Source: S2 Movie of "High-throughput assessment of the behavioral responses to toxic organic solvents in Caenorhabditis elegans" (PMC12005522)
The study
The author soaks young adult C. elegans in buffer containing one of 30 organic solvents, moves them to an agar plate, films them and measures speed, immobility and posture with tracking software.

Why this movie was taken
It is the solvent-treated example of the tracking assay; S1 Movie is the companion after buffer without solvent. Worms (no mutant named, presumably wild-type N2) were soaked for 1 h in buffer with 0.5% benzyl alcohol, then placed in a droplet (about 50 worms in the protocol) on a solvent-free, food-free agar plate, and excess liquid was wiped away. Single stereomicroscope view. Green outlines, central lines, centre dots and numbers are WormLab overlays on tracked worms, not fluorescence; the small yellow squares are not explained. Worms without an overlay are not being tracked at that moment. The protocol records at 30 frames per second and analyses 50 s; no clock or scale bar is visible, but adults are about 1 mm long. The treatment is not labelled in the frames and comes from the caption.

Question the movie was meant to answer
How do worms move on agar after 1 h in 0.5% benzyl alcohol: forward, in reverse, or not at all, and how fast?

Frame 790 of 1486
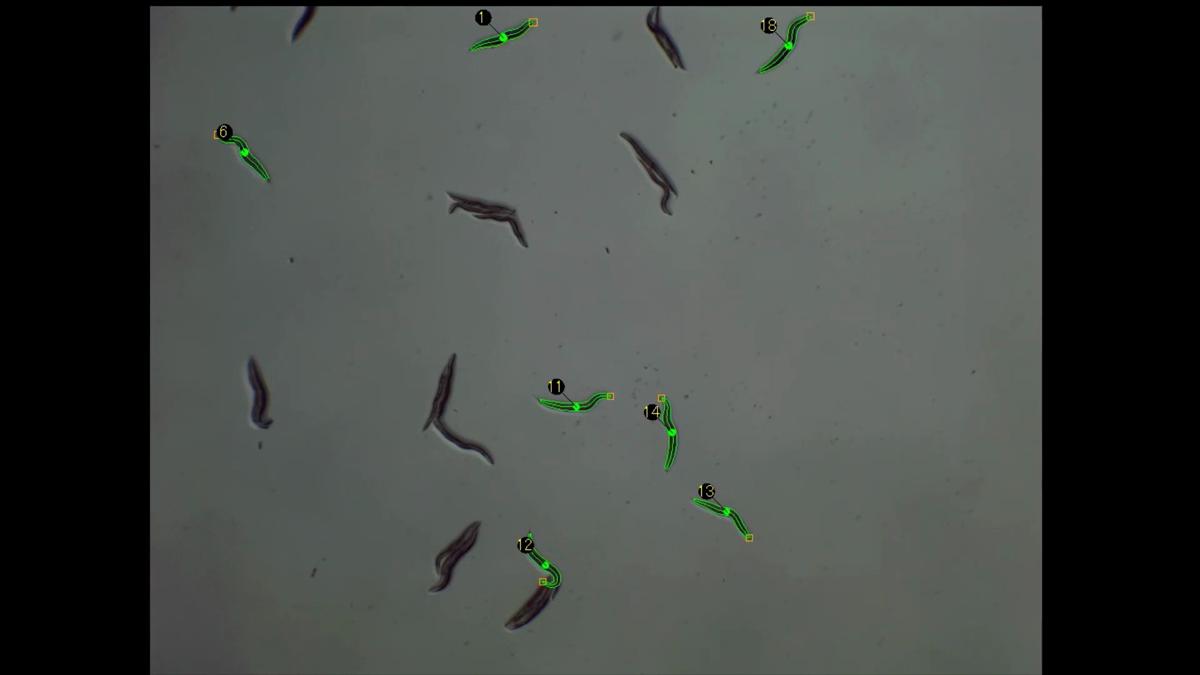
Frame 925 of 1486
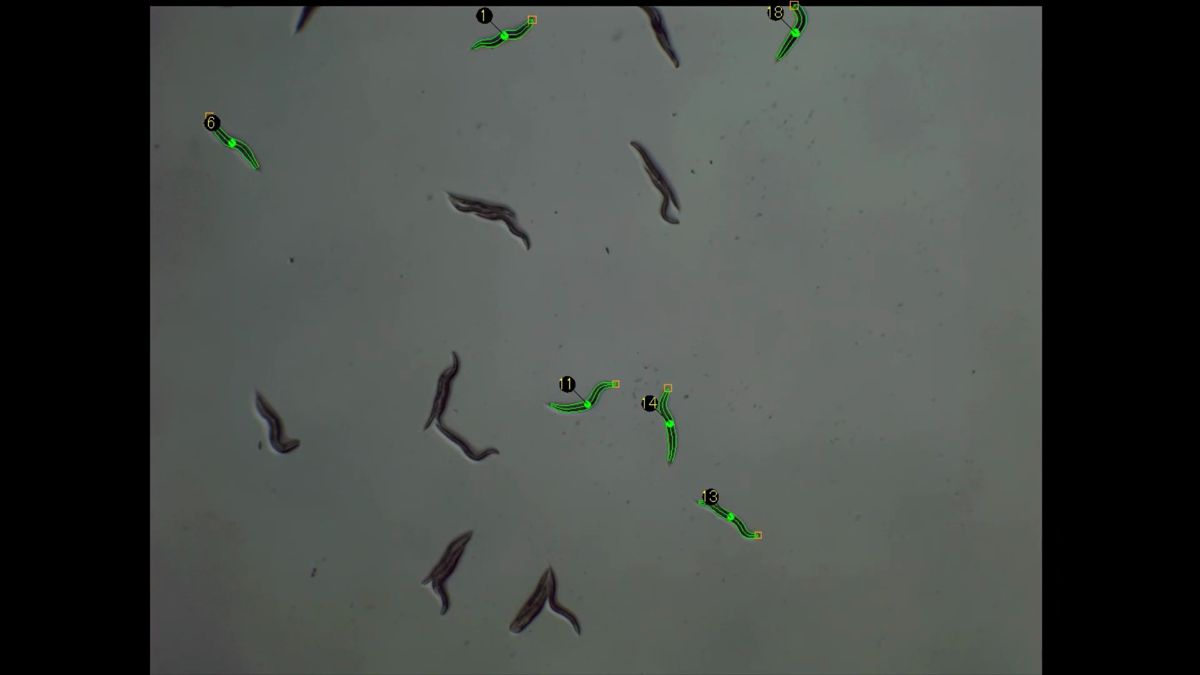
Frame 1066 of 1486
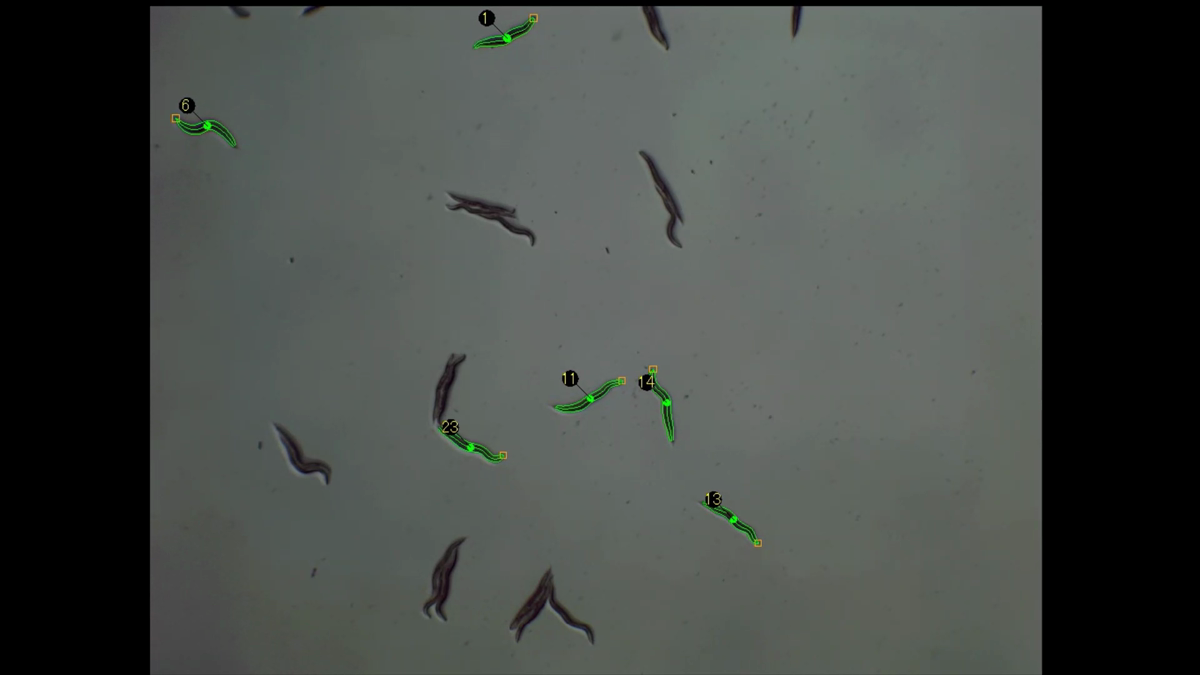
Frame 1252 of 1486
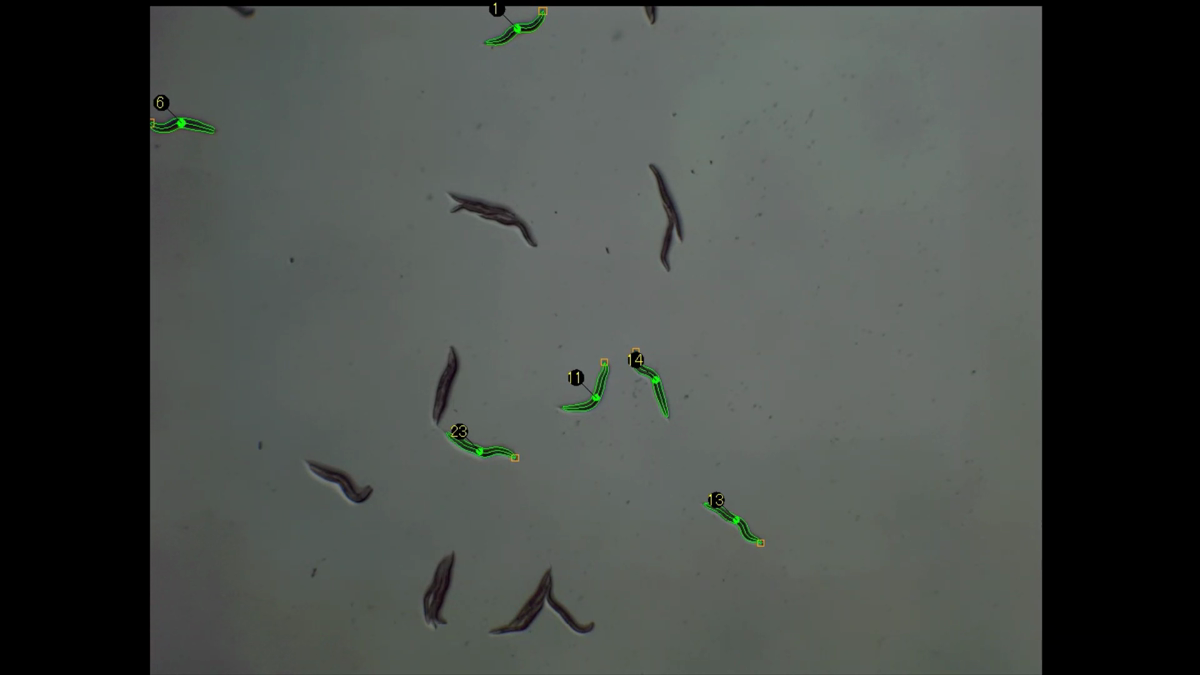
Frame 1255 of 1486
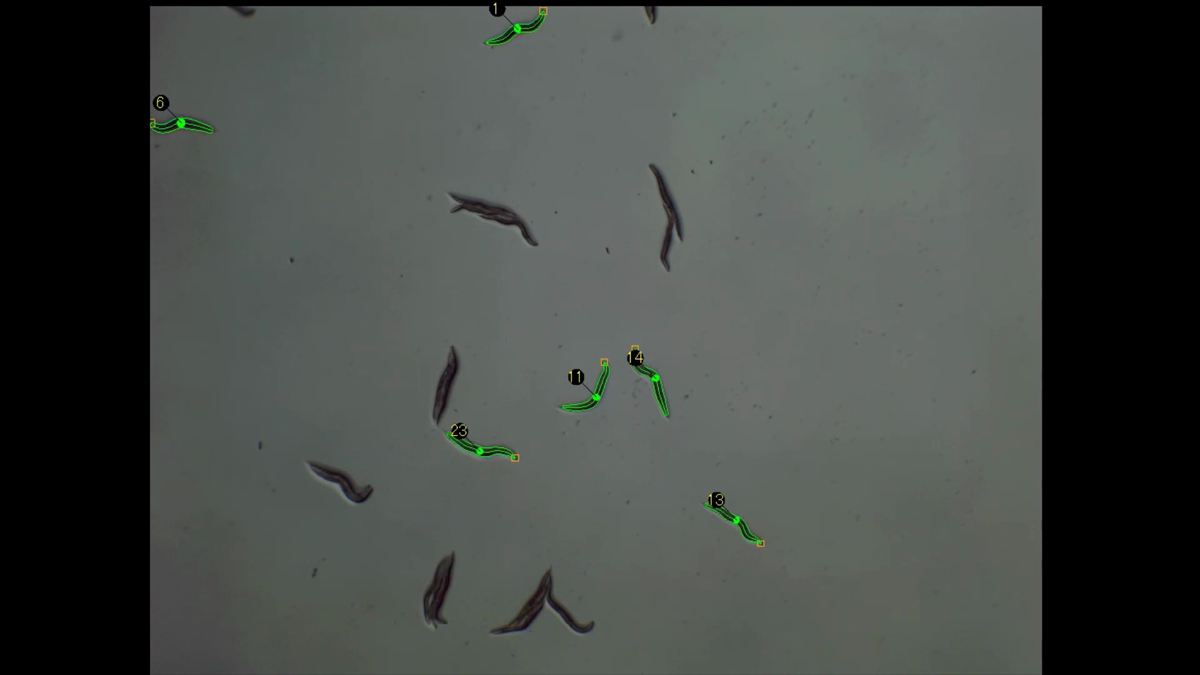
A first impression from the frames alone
Worm 11's front keeps oscillating for about 20 s while its rear half becomes nearly straight and travel almost stops. Seen: in frames 1-382 worm 11 forms S shapes that reach its rear half and crawls at up to about 0.15 mm/s. From about frame 722 its rear half is straight or gently arched. Its front still swings repeatedly (near 764, 849-892, 976 and 1104-1146, roughly every 3-4.5 s if sampling misses no cycles), yet the body hardly advances. It touches no other worm in this period. Established: several parts of the worm motor circuit can generate rhythm, and bends are normally relayed rearward. Inference: the head rhythm runs while relay to the rear trunk fails intermittently. The failure comes after an early good phase on solvent-free agar, which is the opposite of simple steady washout. A pause with head search movements is the main alternative.

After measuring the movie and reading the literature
Solvent-treated worms swing heads while rears lag
In one dish filmed after an hour in benzyl alcohol, a slowing worm kept bending its front end while few of the bends reached its back end; three of the nine other worms measured did this at times, and the cause is untested because untreated worms almost never crawled that slowly.

The test that matters most could not be run: untreated worms crawling as slowly as the treated ones. Only one control window moved forward at 30-60 um/s, and its rear/front bending ratio was also low (0.35). Cause and mechanism are therefore untested.

What is seen: a crawling worm bends its head and passes the bend down its body. In frames 1-382 worm 11 does this at 122 um/s net. In frames 722-1316 its front still cycles at about 0.28 Hz, rear bending roughly halves (SD 1.61 to 0.83) and travel is 30 um/s. Corrections: slowing starts near frames 420-480, the front weakens too, the rear is often gently bent and held, and the bend begun near 1150 does reach the rear. That partly meets the first reader's refutation test.

Worm 11 is not alone, but this is not every worm. Four of 10 tracked worms have slow, head-dominant windows (17 of 75, 12 of them in worms 11 and 14); six have none. Ignoring speed, the counts are 19 of 75 against 0 of 159 in the buffer control. In all 48 control tracks rear bending is at least 0.48 of front bending; 5 of 6 treated worms travelling early in the movie are below that, and worm 10 is not. Near-immobile worm 9 is at 0.78. With isopropanol 5 of 13 tracks fall below the lowest of 10 controls; 2-butanone and tetrahydrofuran show no such fall. Control medians themselves range from 0.48 to 0.63 between movies.

Does relay to the rear fail? The film cannot say. Bend speed along the body follows crawling speed (r = 0.91 control, 0.84 treated), as expected on agar where a worm that does not advance cannot pass bends back. The match is imperfect: in two of worm 11's 11 windows bends moved far faster than the worm. Weak muscle, weak drive and failed relay would look alike. There is no shared relapse: worms 3, 12 and 14 slow, but worms 6 and 1 speed up.

The best reading is partial, fluctuating motor depression, with slow travel and a quiet rear linked. The paper reports slowing, immobility and whole-body amplitude; the figures opened (1, 5, S12, S13) hold no front-to-rear measure. Figs 4, 9 and S1 were not opened. The nearest known result is rear-biased flattening in dop-2 mutants on ethanol (PMC7877767); separable head and tail rhythms are also known (PMC5780042). What is left is a small, one-plate new case.

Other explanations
1. Intermittent failure of bend relay from an independent head rhythm (first reader), about 15% as a distinct mechanism. For: head frequency holds while speed drops about fourfold; front SD is still 3.2-3.6 in two slow windows (601, 841). Against: later the front weakens, some bends reach the rear, wave speed mostly follows forward speed. Test needed: motor neuron and muscle imaging; cannot be run.

2. Ordinary slow crawling or pausing with head search, no drug-specific gradient, about 20%. For: worms are off food; the single slow control window has ratio 0.35. Against: a control worm that paused around frames 1200-1370 held a bent body with little head rhythm (a check kymograph), but that is one pause. Test needed: speed-matched controls; too few in S1.

3. Progressive relapse after an early good phase, under 5% as a plate-wide effect. Against: worms 6 and 1 speed up, 5 to 63 and 2 to 15 um/s; worm 6 starts with a held rear and swinging head, then moves off. For: worms 3, 12 and 14 slow from their first to second window, as worm 11 does.

4. Tracking or overlay artefact, under 5%. Crops show the same shapes.

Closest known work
PMC7877767 (opened), nearest: on 400 mM ethanol dop-2 mutants slow and drag the posterior half, with flattening most pronounced posteriorly; wild type flattens, then recovers; anterior and posterior scored separately. Same: alcohol, rear-biased loss of bending. Differs: mutant, continuous ethanol, circling. Left as new: only the time-resolved head cycling with a lagging rear in presumed wild-type worms after benzyl alcohol.

PMC5780042 (opened): blocking neck or mid-body muscle or neurons uncouples head and tail rhythms. Differs: optogenetic or lesion, and the tail often oscillates faster; here the rear is quieter.

PMC12005522 (source, opened): speed, immobility and whole-body amplitude.

PMC13303680, PMC12124738 (listing only): isoflurane and neuron activity. PMC3604732 (listing only): head movement regularity against body movement.

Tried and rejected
Late onset at frame 722: rejected, about 420-480. Complete failure of bends to reach the rear: rejected. Plate-wide relapse: not found, worms diverge. Wave speed against crawling speed as a sign of separate relay failure: mostly follows crawling, 2 of 11 worm 11 windows do not. Tail-tip curvature: dropped, labels corrupt it. First yellow-square head detection found too few; replaced. In S3-S5, with no overlay, head was assigned from net travel and tracks may repeat a worm, so those ratios are less secure. Two searches for bend-propagation papers did not return the ones sought, so known work may be under-cited.

